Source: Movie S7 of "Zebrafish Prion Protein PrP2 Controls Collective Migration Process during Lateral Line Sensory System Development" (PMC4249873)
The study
The authors reduce the prion protein PrP2 in zebrafish embryos, with morpholinos or a targeted mutation, and examine the development of the posterior lateral line, a mechano-sensory system. Its sensory organs (neuromasts) come from the primordium, a cohesive group of cells that normally travels along the body towards the tail tip and deposits cell clusters on the way.

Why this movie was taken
It is the PrP2-morpholino half of a pair; the control embryo is in a separate movie. The living claudinB-GFP embryo was anaesthetised and embedded in agarose. The GFP, shown in greyscale in a single panel, labels lateral line cells: primordium, neuromasts and the interneuromastic cells between them. The paper does not identify the other cell outlines in view. The caption gives the age as 30 hours post-fertilisation; the methods state one picture every 10 min, within 25 to 45 hours. No clock or scale bar is visible, and the orientation is not stated.

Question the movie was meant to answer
How do the position, speed and shape of the primordium behave over time in an embryo with reduced PrP2?

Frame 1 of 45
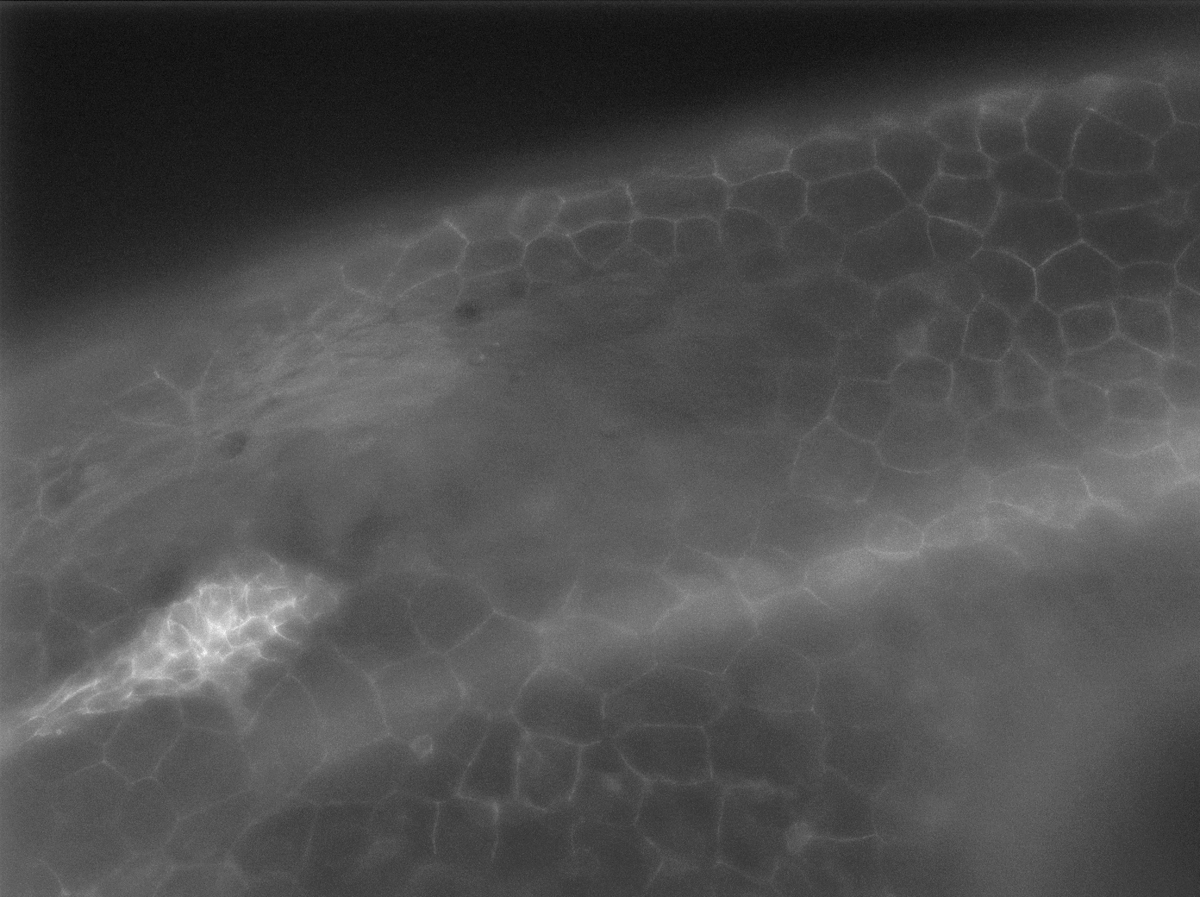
The posterior lateral line primordium is a cohesive group of a hundred or so epithelial cells that normally crawls beneath the skin from near the ear to the tail tip. Other work shows how it does this: leading cells follow a stripe of the chemokine Cxcl12a using the receptor Cxcr4b, while trailing cells, which express Cxcr7b, remove the ligand and so keep a gradient across the group. Behind the front, FGF signalling organises cells into rosettes, which are deposited as neuromasts linked by interneuromastic cells. Travel therefore needs both guidance and adhesion strong enough to keep the group moving as one. PrP2 is a membrane-anchored prion protein, and prion proteins have been linked to cell adhesion, so its knockdown probes whether that coordination survives.

Here the primordium is still a compact, coherent mass, its claudinB-GFP-rich membranes outlining small, tightly packed cells. One end is broad and blunt; the other draws out into a narrow strand of elongated cells leaving the field. Without a stated orientation, I cannot say which end leads, and no separate neuromast is evident. The large, faint polygons around it are probably overlying skin cells, useful as landmarks. A single frame cannot show whether the group is moving.

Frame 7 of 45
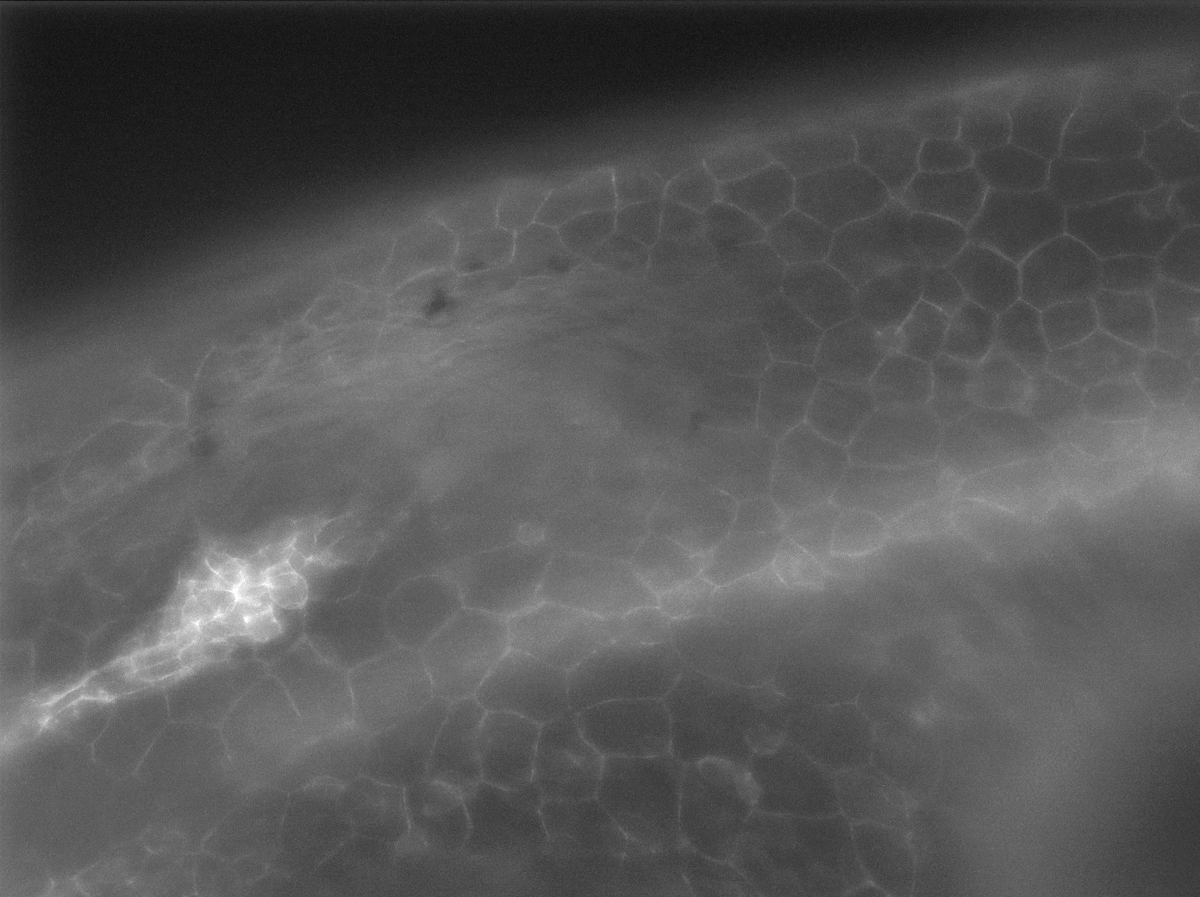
The primordium stays cohesive but makes little headway, while one end changes shape. Skin outlines and pigment spots drift slightly the opposite way; measured against them, the mass shifts toward its formerly blunt end by little more than half a skin-cell width. That is about an hour if frames are 10 minutes apart. Wild-type primordia in other work move at about 0.8 µm per minute (PMC7688310), and the paired control embryo covers roughly half its own length per hour, so this start looks slow, although no scale is given.

The blunt end sharpens into a ragged tip of elongated cells, with faint processes reaching beyond it by the end. This end is therefore probably the front, with cells protruding and perhaps probing for guidance, while the narrow strand would be the trailing side. Deeper in the mass, membranes come to converge on one bright focus, which loosely resembles the apical centre of a rosette, so some epithelial organisation is probably still being attempted. A few cells at the margin briefly round up with sharp claudinB-GFP outlines, probably to divide, but no daughters can be followed. No neuromast separates.

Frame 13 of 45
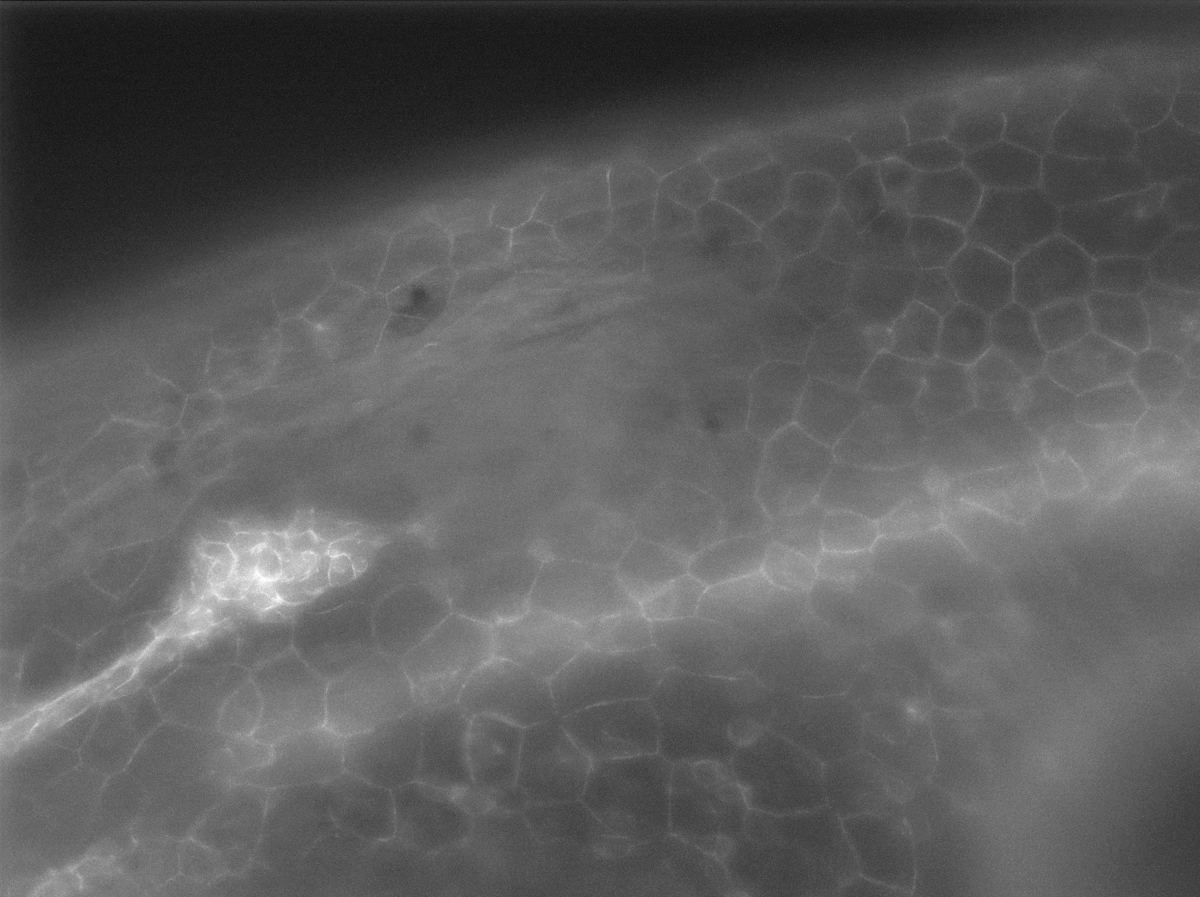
The primordium keeps creeping toward the end taken to be its front, but much of its change is in shape. Measured against skin cells that drift slightly backward, the main mass gains roughly half a skin-cell width to one, so advance is still slow. The continued direction supports the earlier choice of front.

The ragged tip has not grown into a sustained advance: the elongated front cells give way to a compact wedge of rounder cells, with only faint processes ahead. The rosette-like focus of membranes is still visible at first but then disperses into an even mesh, so the cells probably fail to hold a rosette together, though a change of focal plane could contribute. Behind the mass, the trailing cells narrow into a tight, stretched cord, and the mass now bends away from the cord's line. The front probably pulls forward while the rear stays attached, drawing the trailing cells out under tension; cells moving from the cord into the mass could give the same picture. A thin strand behind the group is not itself abnormal, since the paired control trails one too. Adhesion is evidently strong enough to hold the group together here, so reduced PrP2 may affect coordinated traction or guidance more than bulk cohesion. No neuromast has separated.

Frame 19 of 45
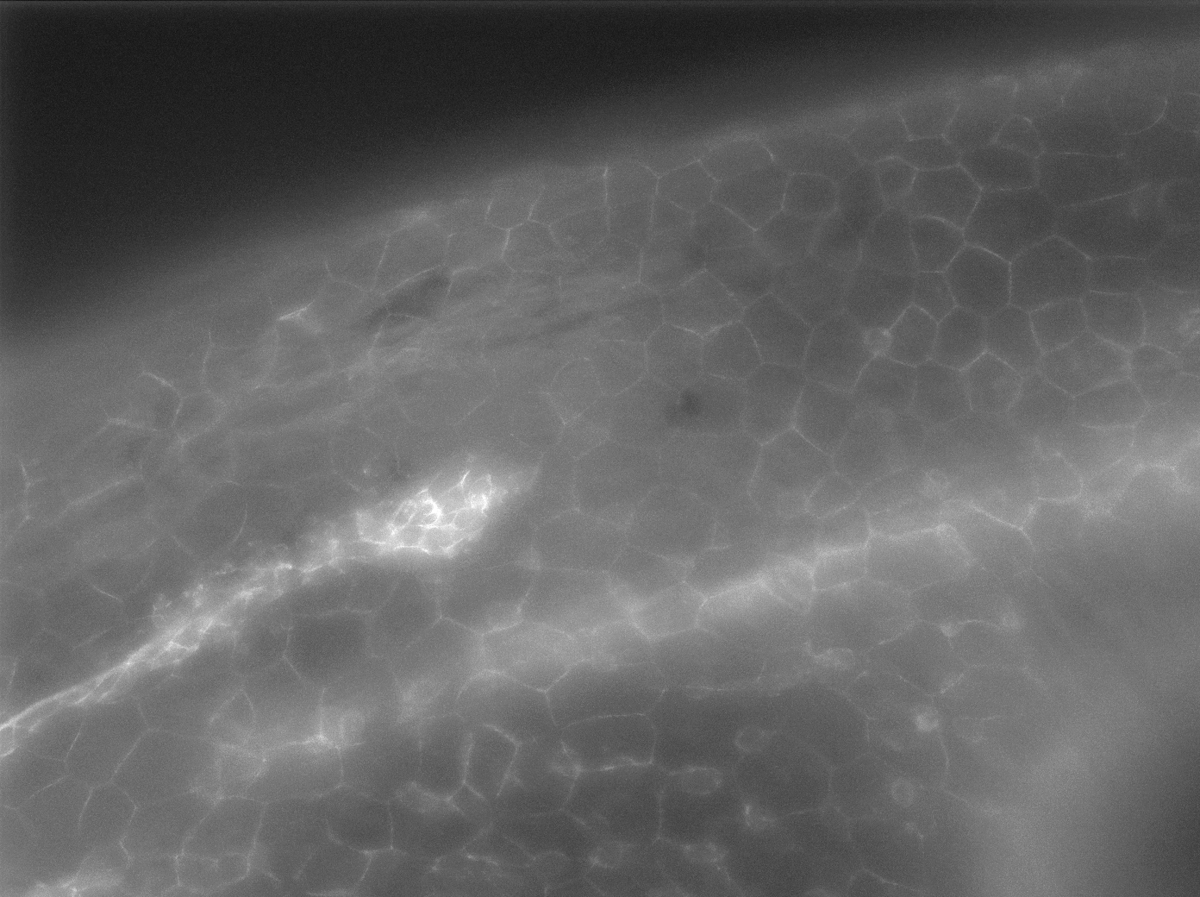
The primordium now advances clearly but loses its compact form, as its front pulls away from cells that do not keep pace. Measured against the skin, the leading edge gains about two skin-cell widths, roughly three times its advance in the previous hour. The mass first stretches into a long wedge, then a waist appears, leaving a smaller, tightly packed front group joined by a narrow neck to a broader, looser trail. The front group now covers about a third less area than the mass did at the start of this hour. The trail lies about where the back of the mass and the base of the cord had been, so it probably contains cells shed from the main group.

Its ragged margin, with small claudinB-GFP-positive protrusions or fragments, suggests weakened contacts or traction among the trailing cells, though blebbing or dying cells could look similar. Deposition of a proto-neuromast is an alternative, but no rosette or rounded cluster is evident there. My earlier view that bulk cohesion was largely spared now looks too strong: contacts hold at the front, while the rear is thinning and fraying without breaking.

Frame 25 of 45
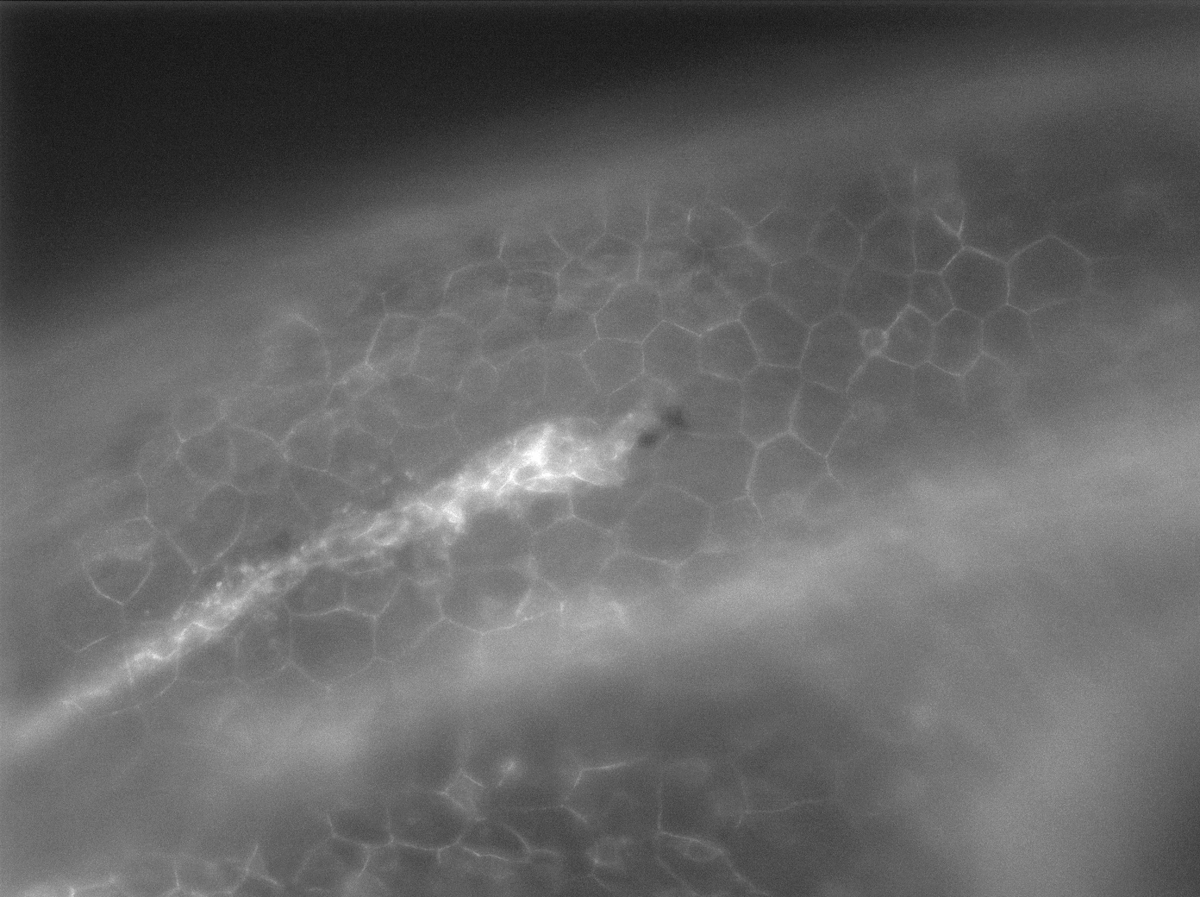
The front group keeps migrating without breaking its link to the cells behind, so the primordium becomes a compact head drawing out a lengthening chain. Against the nearly stationary skin, its leading edge gains nearly two skin-cell widths in fairly even steps, about as fast as in the previous hour, suggesting that directional traction persists. The front narrows into elongated cells with fine processes, then broadens again while advancing, and its tip reaches a pair of pigment spots.

The earlier neck does not pinch off. Cells paid out from the back of the head now fill it, making the trail longer and more even; their contacts probably hold, but their movement lags. The trail keeps its ragged, beaded margin, and a small claudinB-GFP-positive tuft at the rear flank stays behind as the mass moves past, perhaps a shed cell or fragment. A slight thickening behind the head could be an early deposit, but shows no clear rosette and has not separated, so uneven shedding is at least as likely as neuromast deposition.

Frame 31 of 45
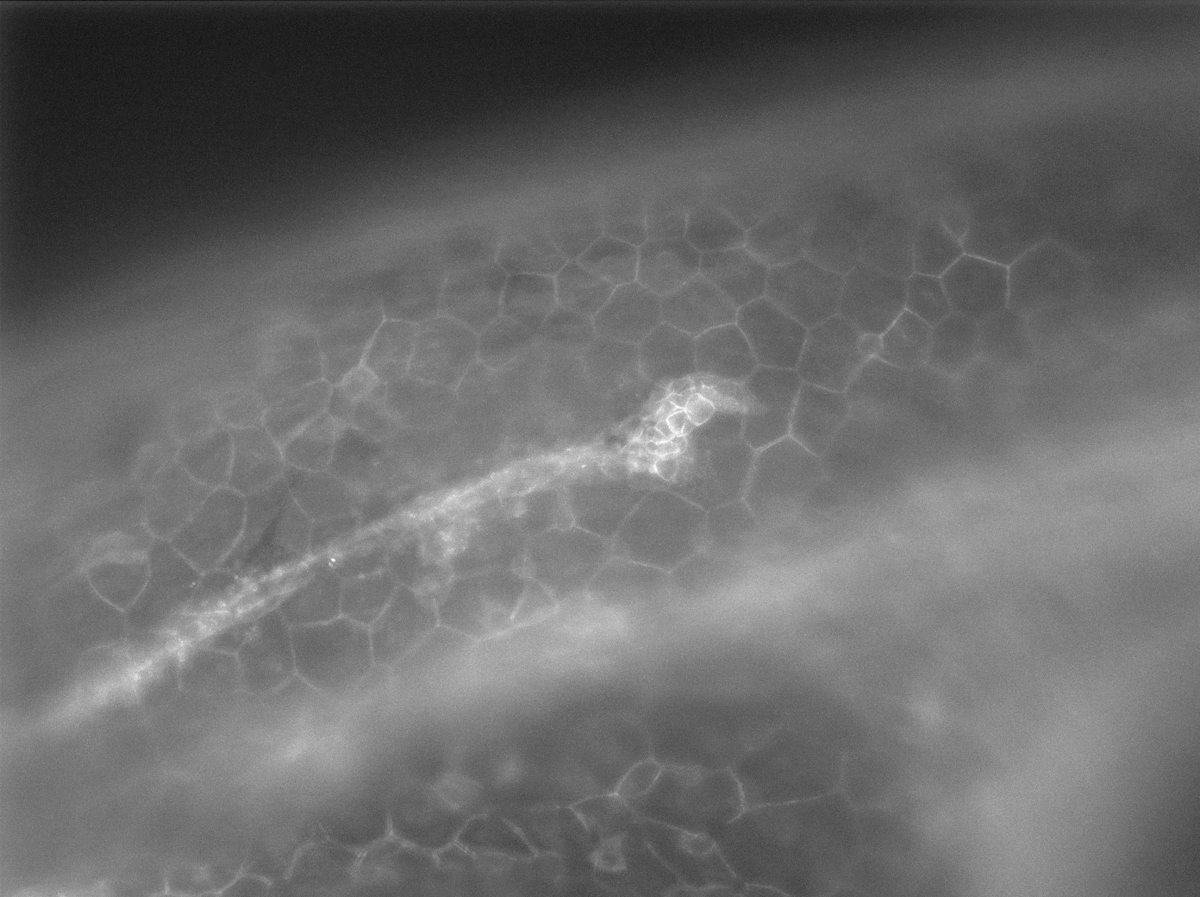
The front group first divides its effort, then resolves it. Its leading cells spread into two prongs on either side of the pigment, making a forked front, before cells fill the upper prong while the lower stalls and rounds off. The head therefore turns and keeps advancing, but it slows: after the first step its tip moves at about half its earlier pace, gaining rather under one and a half skin-cell widths over the hour against stationary skin. Competing leader cells may briefly have pulled in different directions; a patchy guidance path or the pigment cell acting as an obstacle could do the same.

The head is now shorter, with rounded, sharply outlined cells, partly perhaps because of better focus. Two enlarged cells may be preparing to divide, but no division can be confirmed. Behind it, the trail draws into a thinner, still continuous cord, so the head is probably shrinking by compaction and by losing cells into it. The earlier thickening smooths out rather than becoming a neuromast, favouring uneven shedding. A loose claudinB-GFP-positive tuft remains beside the cord, probably flank cells or fragments left behind.

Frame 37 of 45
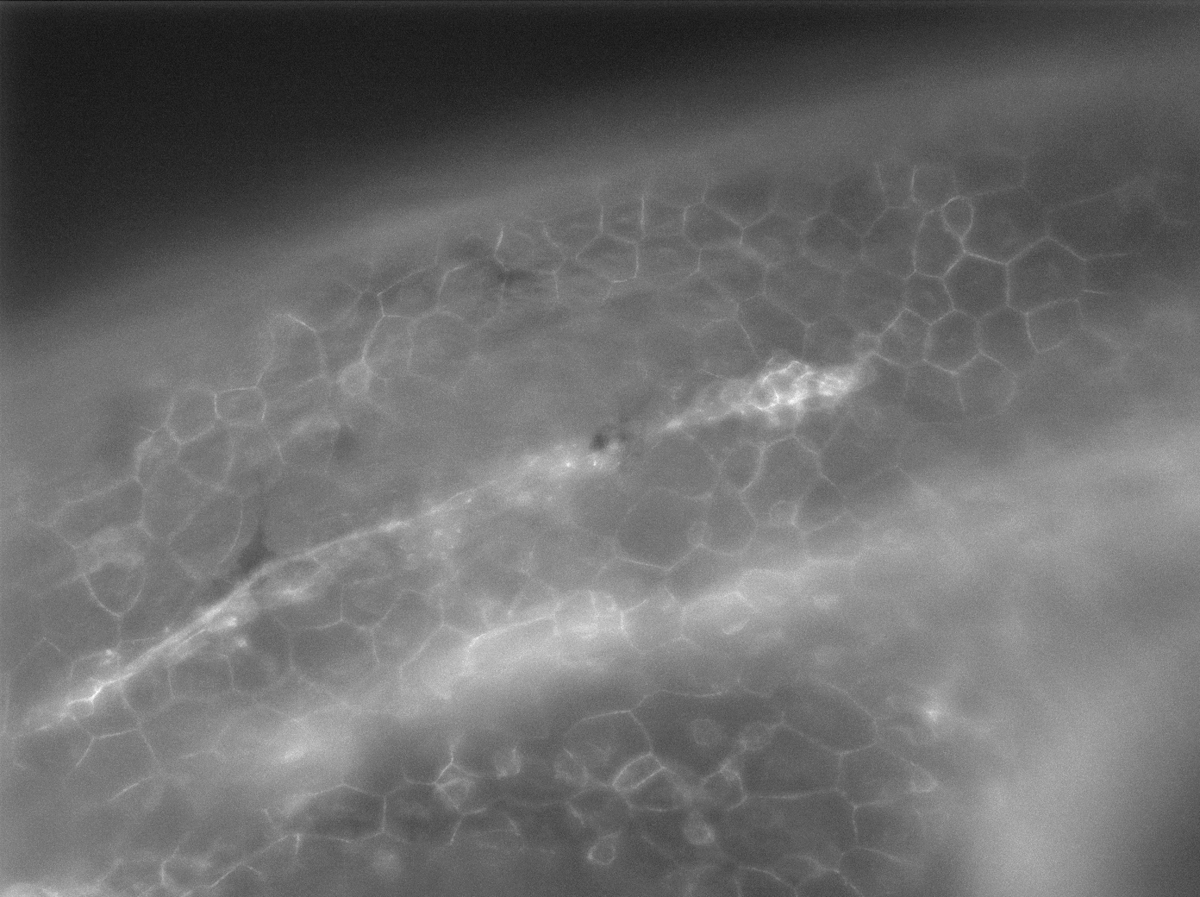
The head takes back its stalled cells and moves on as one group, but its link to the trail thins almost to nothing. The cells of the lower prong are drawn in behind the leaders, so the fork resolves without a split. The front edge then hardly advances while cells bunch up behind it, before moving on as a tapered wedge, gaining about one and a half skin-cell widths overall. Guidance and traction therefore still work in the head, though in bursts.

As the head leaves, its rear tapers and a faint or empty stretch appears beside the pigment, where the cord had been continuous. The trailing contacts may have given way under tension, but pigment and a focus shift toward the skin could hide a fine bridge. Further back, the cord becomes a thin strand with scattered small clumps, perhaps stretched interneuromastic-like cells. No convincing rosette has been deposited, so the head is probably still losing cells unevenly rather than as organised proto-neuromasts.

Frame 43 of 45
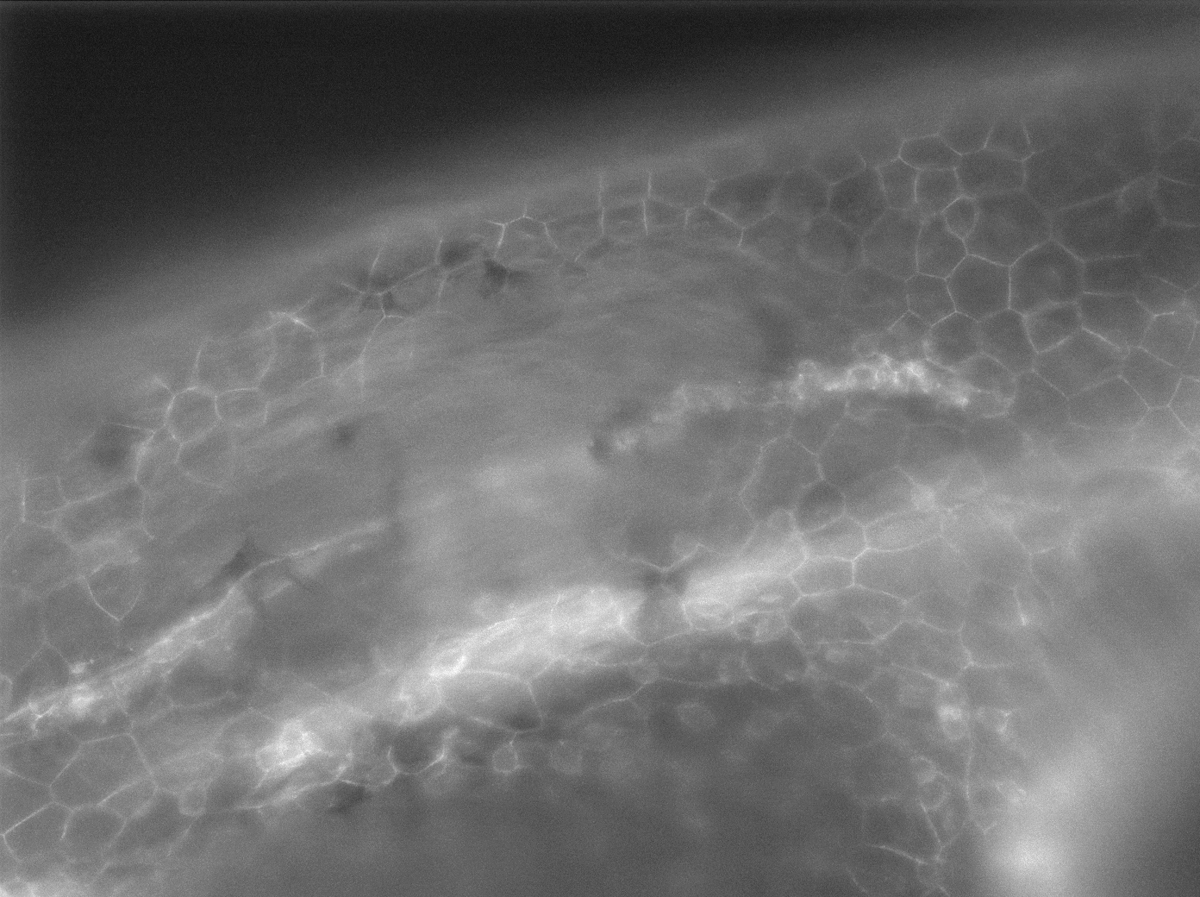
The head keeps migrating but spreads into a long, loose chain, so forward traction persists while compactness is lost. Against the nearly stationary skin, its tip gains one and a half to two skin-cell widths in small, fairly even steps. Its wedge of packed cells thins into an arched, ragged file, and the leaders turn away from the near body edge, perhaps following a curved guidance path.

Cells at the back lag, and their blurred claudinB-GFP now fills the faint stretch up to the pigment. That stretch was therefore probably bridged or refilled, which weakens my suggestion that the contacts there had given way. Contacts may be holding while the cells fail to stay bunched, although head cells slipping apart would look similar.

Farther back, the middle of the cord disappears, but so do the skin outlines above it, so focus is a likelier cause than a break. No rosette or separate neuromast can be made out, consistent with continued disorganised shedding rather than patterned deposition.

